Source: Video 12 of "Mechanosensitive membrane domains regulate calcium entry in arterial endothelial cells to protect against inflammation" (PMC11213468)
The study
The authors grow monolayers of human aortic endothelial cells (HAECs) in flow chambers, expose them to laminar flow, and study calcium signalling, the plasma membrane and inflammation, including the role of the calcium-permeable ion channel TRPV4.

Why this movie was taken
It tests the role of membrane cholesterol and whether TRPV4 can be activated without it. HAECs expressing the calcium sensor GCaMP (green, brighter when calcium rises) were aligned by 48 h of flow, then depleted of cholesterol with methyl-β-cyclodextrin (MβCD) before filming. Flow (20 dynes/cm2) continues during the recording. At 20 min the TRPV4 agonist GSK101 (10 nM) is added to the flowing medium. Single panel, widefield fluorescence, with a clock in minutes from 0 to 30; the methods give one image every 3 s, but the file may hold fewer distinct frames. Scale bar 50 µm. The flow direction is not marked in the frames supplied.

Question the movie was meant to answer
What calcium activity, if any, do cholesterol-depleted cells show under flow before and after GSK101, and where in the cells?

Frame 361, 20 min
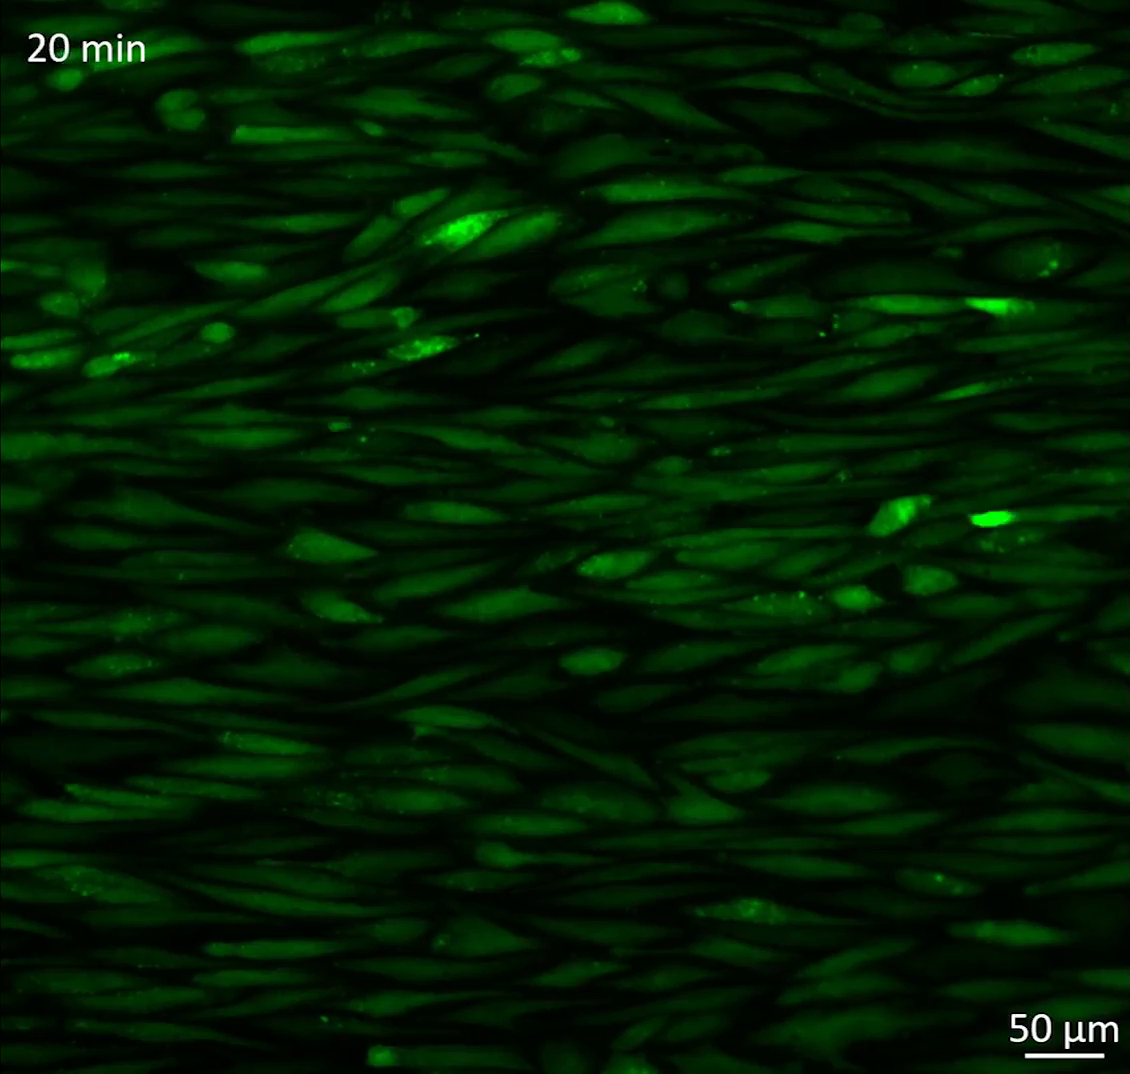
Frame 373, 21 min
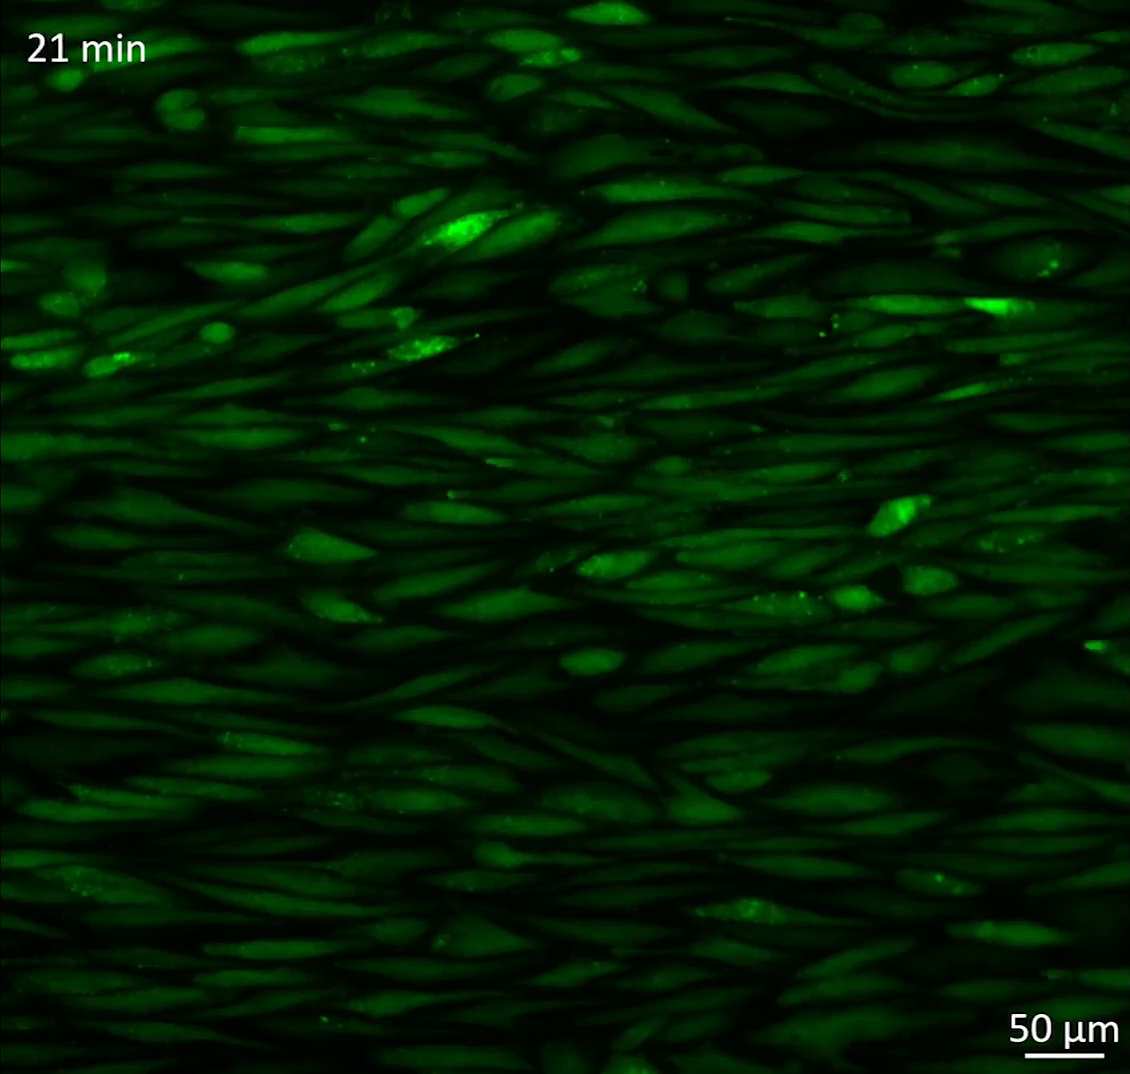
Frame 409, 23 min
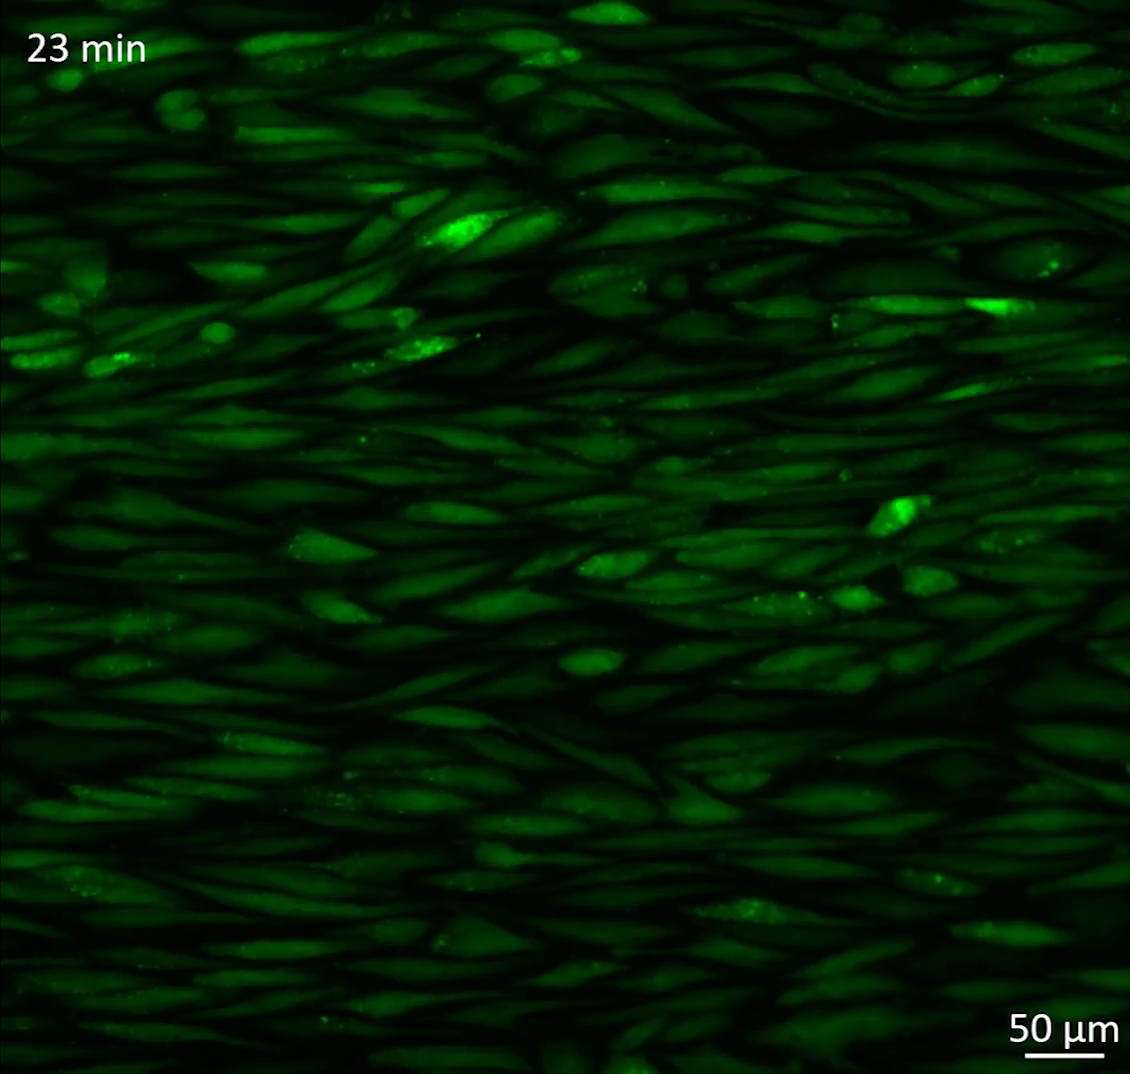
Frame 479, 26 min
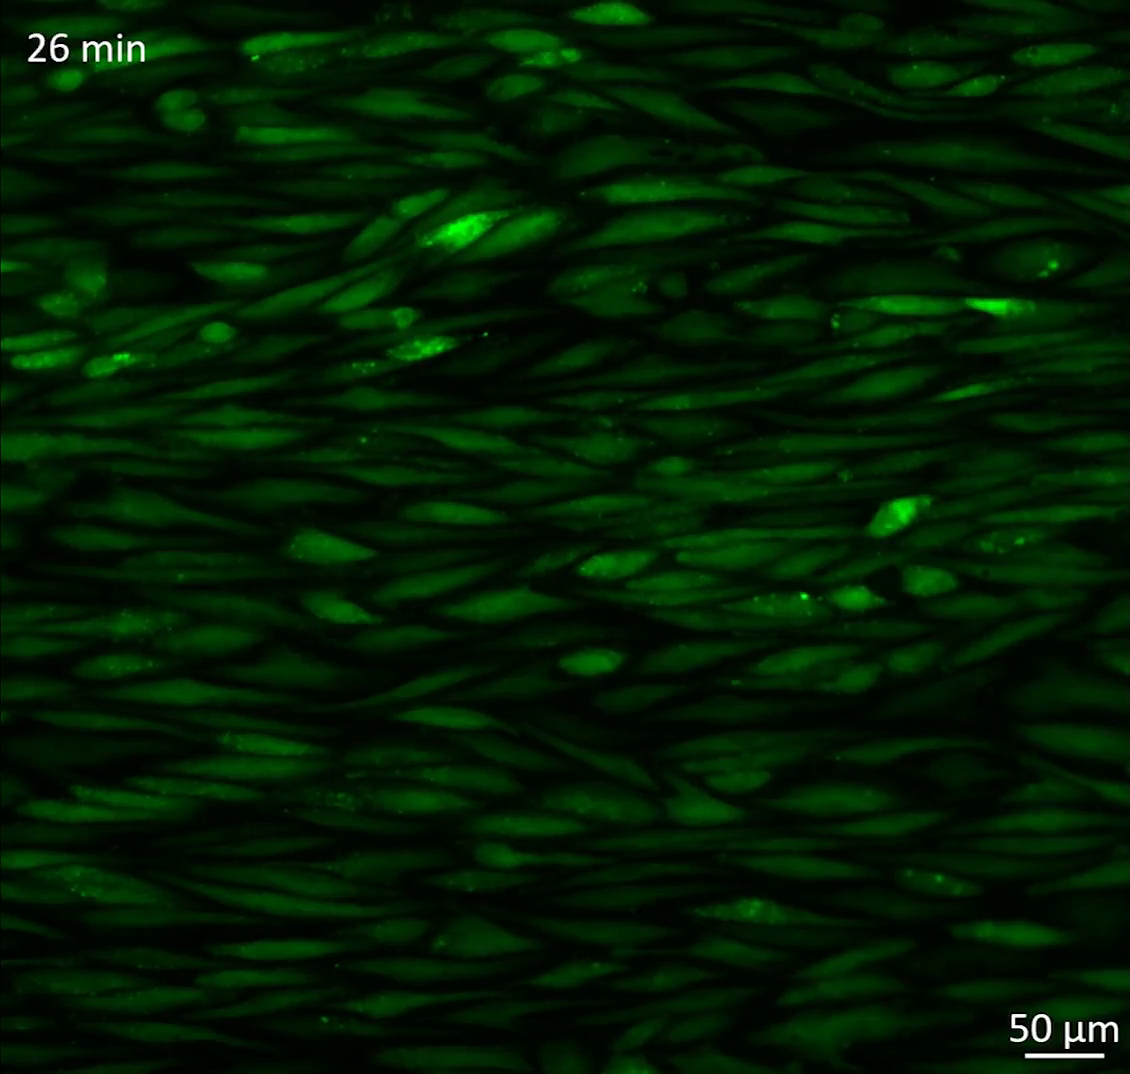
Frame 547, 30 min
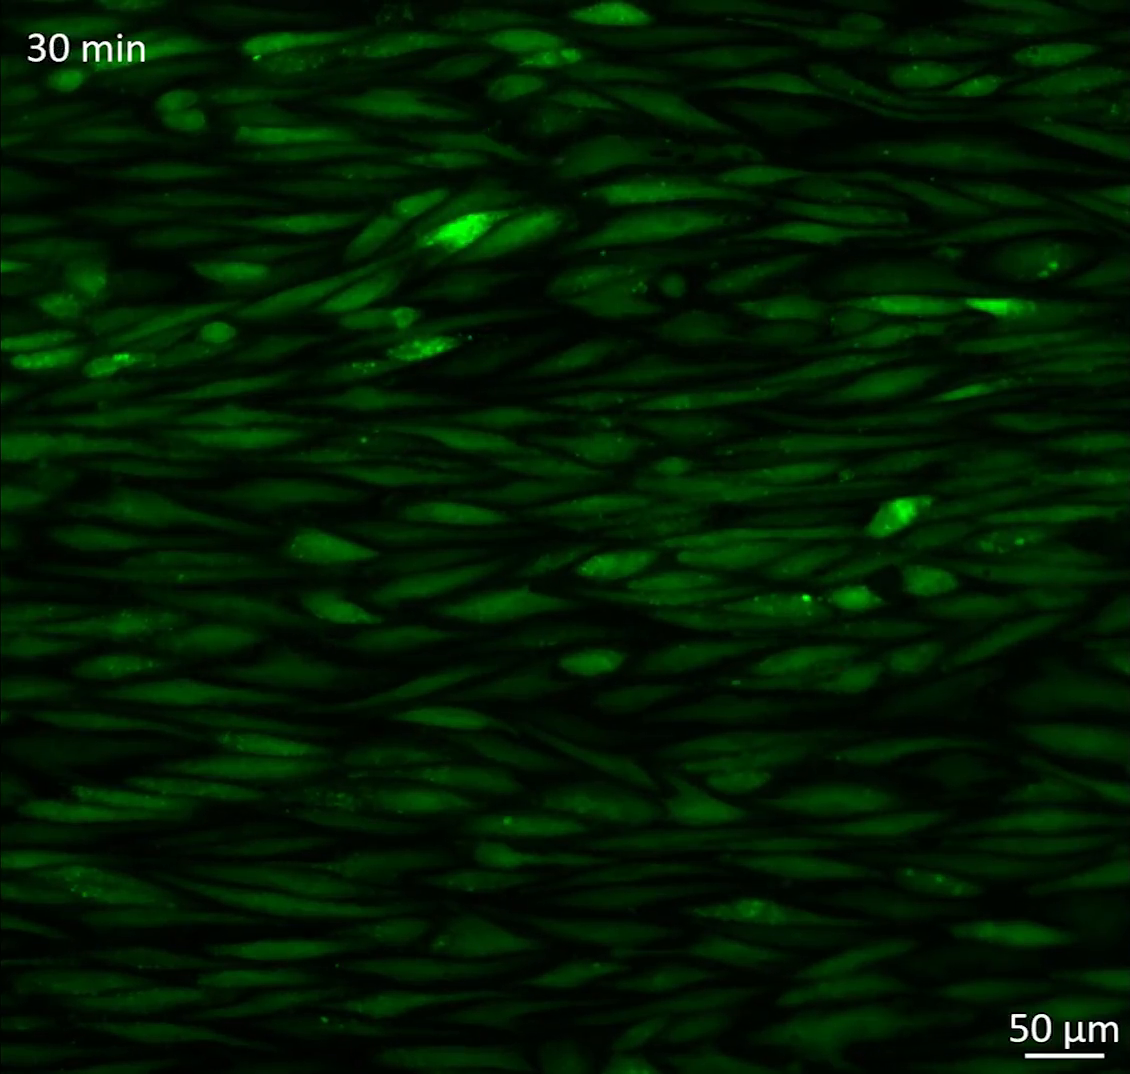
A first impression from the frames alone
The agonist reveals one active end per cell, and neighbouring cells agree on which end, despite cholesterol extraction. Seen: wherever the rest of the cell can be traced, the GSK101-evoked GCaMP signal sits at the same end of the spindle. Several signals look like comets, brightest at the tip and grading into the body. Established: a soluble agonist under flow bathes the whole cell surface, so a local response must come from polarity within the cell. Inference: flow set up a polarity of TRPV4, its coupling partners or stores that does not need normal membrane cholesterol to persist over this period. Cholesterol may then be needed to couple shear to the channel rather than to keep the channel machinery in place. Residual cholesterol at that end, or a thin tip that amplifies calcium through its high surface-to-volume ratio, could also explain it. The thin-tip idea alone predicts both ends firing, which is not what these frames show.

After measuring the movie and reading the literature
TRPV4 drug fires mostly the cells' left ends
In one movie of flow-aligned aortic cells stripped of cholesterol, a TRPV4-opening drug set off calcium flashes mainly at the left end (58 of 83 flash sites), which is the upstream end if the authors' labelling is right, whereas two untreated movies leaned to the right end; the flow direction of this recording could not be checked.

The direction of flow in this recording, on which the biology turns, cannot be tested from the files. What follows is one treated movie.

Endothelial cells aligned by steady flow normally show calcium bursts at their downstream end, where caveolin-1 and raft lipids gather. The movie asks what remains after cyclodextrin strips the cholesterol. For 20 minutes the sheet is nearly silent; 10 nM GSK101 then evokes scattered, end-sized flashes.

The first reader saw one active end per cell and agreement between neighbours. The pixels support a majority, not a rule. Asking on which side of each flash the cell body lies, 58 of 83 sites are at left ends, against 49% for random points. In randomly mirrored tiles, 18 of 22 readable sites were left; 14 more were unreadable. The comet shape is barely measurable.

Two untreated aligned fields lean the other way: Video 1 clearly (92 strong right against 41 left; 11 against 3 in mirrored scoring) and Video 2 weakly, significant in one of six settings. A third untreated field, where flows converge, is flat in one window and leans left in another, so the contrast is with two movies, not with untreated cells in general.

Which end is left? The representative cell of Figure 6D can be found here, unmirrored, at site 24 (template correlation 0.74, next best 0.45). It fires at about 20.4 and 21.7 minutes, like the first two published spikes; the later two were not recovered. The authors call its right tip downstream. On that label most flashes here are upstream, and the published example belongs to the minority. The paper's heatmap after GSK101 has its brightest column upstream, while the text says 'ends' and the Supplemental Figure 6B legend says downstream. The heatmap may include this field, so it is not independent.

Two readings are nearly level. Either cholesterol removal leaves the upstream end the more excitable to the drug, or flow here ran right to left and the label is reversed. A mirror-like bias and a weak reversal of resting-cell shape favour the second, though shape asymmetry is absent in the convergence field too. Only the second would rescue the first reader's idea that normal polarity outlasts cholesterol. Thin tips and residual cholesterol were not measured.

End-localised agonist responses are in the paper and the upstream excess is plotted there. What is added is a count, and a discrepancy between example and majority. The pump direction in the raw metadata would settle it; then GSK101 in aligned cells with and without cholesterol, before and after flow reversal.

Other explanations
1. Flow ran right to left here and the label or analysis assumed left to right (35%). For: the bias mirrors control Video 1 (47 of 65 left against 92 of 133 right among strong scores), and resting-cell asymmetry is +0.027 ± 0.013 here against -0.046 and -0.085 in Videos 1 and 2. Against: the shape reversal is weak (16 of 25 tiles positive), is about zero in untreated Video 6, could be due to MβCD, and the authors label the right tip downstream. Under this rival the normal polarity would outlast cholesterol, as the first reader proposed.
2. A consistent tip-thickness difference amplifies calcium at one end (10%). For: shape asymmetry differs from controls. Against: height not measured. Untested.
3. Overlapping spindles misassign tips (5-10%). For: 14 of 36 tiles unreadable. Against: random points score 49%, and mirrored scoring agrees.
4. Agonist arriving from one side (5%). Against: events go on for 10 min; 3 of the 45 brightest candidate sites (1, 3, 21) fired in at least three bursts; delivery at this shear bathes a cell within a frame (established knowledge).
5. Residual cholesterol at one end: open. ALO-D4 falls about eightfold, with no end-resolved measure.

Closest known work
PMC11213468 (source; opened): nearest; same cells, drug and end localisation; plots the upstream excess but writes 'ends' or 'downstream'. Left as new: only the count from the movie, that the example cell belongs to the minority, and the contrast with Videos 1 and 2. PMC8633027 (opened): in trabecular meshwork cells MβCD augments GSK101-evoked TRPV4 calcium signals; it cites suppression in endothelium; nothing on cell ends or flow alignment in the passages read. Abstracts only: PMC9495961 (cholesterol limits TRPV4; endothelial H2S dilation), PMC6351496 (agonist alters membrane TRPV4), PMC7948745 (Piezo1 'upstream' in pathway order).

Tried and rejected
Full-resolution 3-D labelling ran out of memory, redone at half resolution. Matching Figure 6D by its four spike times found no clear cell; the shape template did. Event skew as proof of comets: too weak. Video 6 as an independent direction check: sign depends on window, shape asymmetry about zero. Debris as a flow marker: no usable track. Onset order: defeated by compression.

